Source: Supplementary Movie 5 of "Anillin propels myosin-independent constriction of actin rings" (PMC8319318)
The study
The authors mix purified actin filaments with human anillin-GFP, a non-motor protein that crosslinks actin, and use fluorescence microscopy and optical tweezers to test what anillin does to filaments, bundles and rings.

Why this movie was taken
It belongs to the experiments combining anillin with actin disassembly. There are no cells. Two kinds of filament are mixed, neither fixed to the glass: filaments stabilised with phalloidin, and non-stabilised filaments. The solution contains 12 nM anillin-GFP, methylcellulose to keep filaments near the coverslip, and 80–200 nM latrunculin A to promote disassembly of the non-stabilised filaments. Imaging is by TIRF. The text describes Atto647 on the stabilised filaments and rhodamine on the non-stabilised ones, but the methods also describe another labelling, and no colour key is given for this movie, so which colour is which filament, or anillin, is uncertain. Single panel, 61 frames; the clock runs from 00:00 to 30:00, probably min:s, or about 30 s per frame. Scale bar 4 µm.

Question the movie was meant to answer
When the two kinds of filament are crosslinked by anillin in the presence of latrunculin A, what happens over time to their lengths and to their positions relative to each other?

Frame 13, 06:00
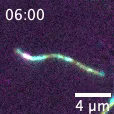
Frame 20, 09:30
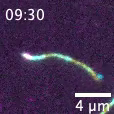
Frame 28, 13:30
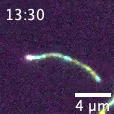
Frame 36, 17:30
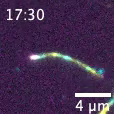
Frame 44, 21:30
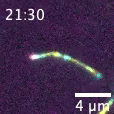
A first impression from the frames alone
The partner shortens in bursts separated by long arrests, already before it reaches the overlap. Frames: the overhang is nearly stable for about 7 min, is lost mostly between 07:00 and 09:30, and then the end retreats at about 10:00-12:00, 16:00-18:00 and 22:00-24:00 with stops of about four minutes between. The initial arrest occurs on the overhang, away from the labelled segment, so crosslinks to the segment cannot explain it. Established knowledge: interrupted depolymerisation of fluorescently labelled actin has been attributed to light-induced protomer dimers. Inference: the stepwise sliding may inherit its rhythm from arrests of the filament end (photo-damage, phalloidin exchanged from the partner, bound anillin, capping) rather than from the mechanics of anillin.

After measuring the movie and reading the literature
Actin end shortens in bursts between long stops
In one bundle the unprotected actin filament shortens in three bursts separated by full stops of four minutes or more, the first stop coming before its end meets the protected filament, and the authors' own kymograph of this bundle already shows it.

The test that would identify the cause cannot be run: no movie combines latrunculin with no anillin, and none varies the light. What follows is one bundle, compared with two others.

The movie shows a non-stabilised actin filament (cyan) carrying a short phalloidin-stabilised segment (magenta), with anillin (yellow; key). The reader said that the near end shortens in bursts and that the first stop comes before it reaches the segment.

This is seen. The end is still for about 7 min, retreats 1.3 µm from 07:00 to 12:00, stops for 4 min, retreats 0.5 µm at 16:00-18:00, stops for 4 min, retreats about 0.3 µm at 22:00-24:30 and stops again. Models with stops beat smooth curves. The first stop occurs with the end 0.4-0.6 µm beyond the segment. The reader split one retreat in two. The third burst is the weakest, under a clipped part of the display.

The link to sliding holds one way better than the other. In 4 of 4 arrests after contact (three here, one in Movie 7) the segment does not advance. But only 1 of 3 bursts here is clearly followed by the segment: in the first the segment moves about four times more slowly than the end and started drifting earlier, and in the third it stays put while the end retreats inside it.

Repeats are partial. Movies 6 and 7 each show a long stop, but neither shows repeated bursts; both mainly slow down. Two ends made by a break in Movie 7 stay still, while a bare tail in Movie 6 shortens slowly. So stops do not need a stabilised segment, but anillin coats the whole bundle and is not cleared.

The paper already contains this. Fig. S3 plots a kymograph of this very bundle with the stairs and the early stop, and the Fig. 3b legend says that pauses in disassembly cause pauses in sliding. It gives no cause in the passages I read.

The cause is untested. Pauses are known in labelled filaments without a crosslinker (PMC3181223), and inactive pointed ends were argued not to be light damage (PMC4375888). Light damage, anillin and a composite bundle all remain possible. Against light damage, a cyan stretch does not bleach; for it, the other movies slow with time and magenta fades. Real, but already plotted, and of low interest.

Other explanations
1) Light-induced dimers, 0.25. For: pauses accumulate over about 10 min in labelled filaments (PMC3181223); Movies 6 and 7 slow with time; the magenta signal falls 37% over the movie, which may be bleaching. Against, weakly: the first arrest is present at frame 1 and ends; cyan at 7-7.5 µm does not bleach (blue 116 to 128). Earlier light unknown.
2) Inactive end or side-binding protein, 0.4. For: untethered pointed ends are inactive from the first frame, unlike the photo-dimer prediction (PMC4375888). Against: those were other proteins and monomer present; polarity unknown here. Anillin covers the overhang, so anillin crosslinks are not excluded even for the first arrest, contrary to the reader's logic, which excludes only crosslinks to the segment.
3) Composite bundle, 0.2. For: a brighter band, present from the start, has its left border near the third arrest; brightness inside it drops about 15-20% near 10-12 min with 7-7.5 µm unchanged. Against: no matching step at the first two arrests; labelling is patchy.
4) Phalloidin transfer, capping or other, 0.15. First arrest is within about 0.6 µm of the segment; no transferred magenta seen, but label and drug need not move together.
5) Tracking or display artefact, about 0.02 for the first two bursts (0.5-1.3 µm steps, 0.03-0.09 µm jitter), about 0.15 for the third.

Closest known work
Nearest: PMC8319318 (opened), the source paper. Same bundle, same stairs plotted, same conclusion that pauses in disassembly pause sliding. Left over: the fitted speeds, a remark that the first stop precedes overlap, and that not every burst is followed by the segment; no new mechanism.
PMC3181223 (opened, passages): pauses in depolymerising single labelled filaments, more on a 10 min scale; no crosslinker.
PMC4375888 (opened, passages): pauses and an inactive pointed end, modified by side-binding proteins, argued not to be light damage; no anillin or latrunculin.
PMC10949937 (opened, passages): fascin bundling protects filaments from cofilin; no bursts in the passages read.
Niedermayer et al. 2012 (light-induced dimers): not found in the open collection; known only as cited in PMC4375888.

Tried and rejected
Smooth retreat: rejected by BIC on the cyan end. Constant-rate stochastic loss: at 0.08 µm/min the first 6.5 min should lose about 0.5 µm with Poisson spread about 0.04 µm; about 0.1 µm was lost. Repeated frames: none. Green edge as actin end: dropped after overlap, because anillin on the segment contributes. Repeated bursts as a general feature: not supported, 0 of 2 other movies. 'Every burst drives sliding': not supported, 1 of 3. Earlier wording that the bare tail of Movie 6 is static: withdrawn, it shortens slowly. Arrest positions against anillin spots in the first 6.5 min: the only clear yellow peak is at the segment, so uninformative. Movie 7 right end in the straightened kymograph is cut by my crop, not used. Folder other5 present but not used.

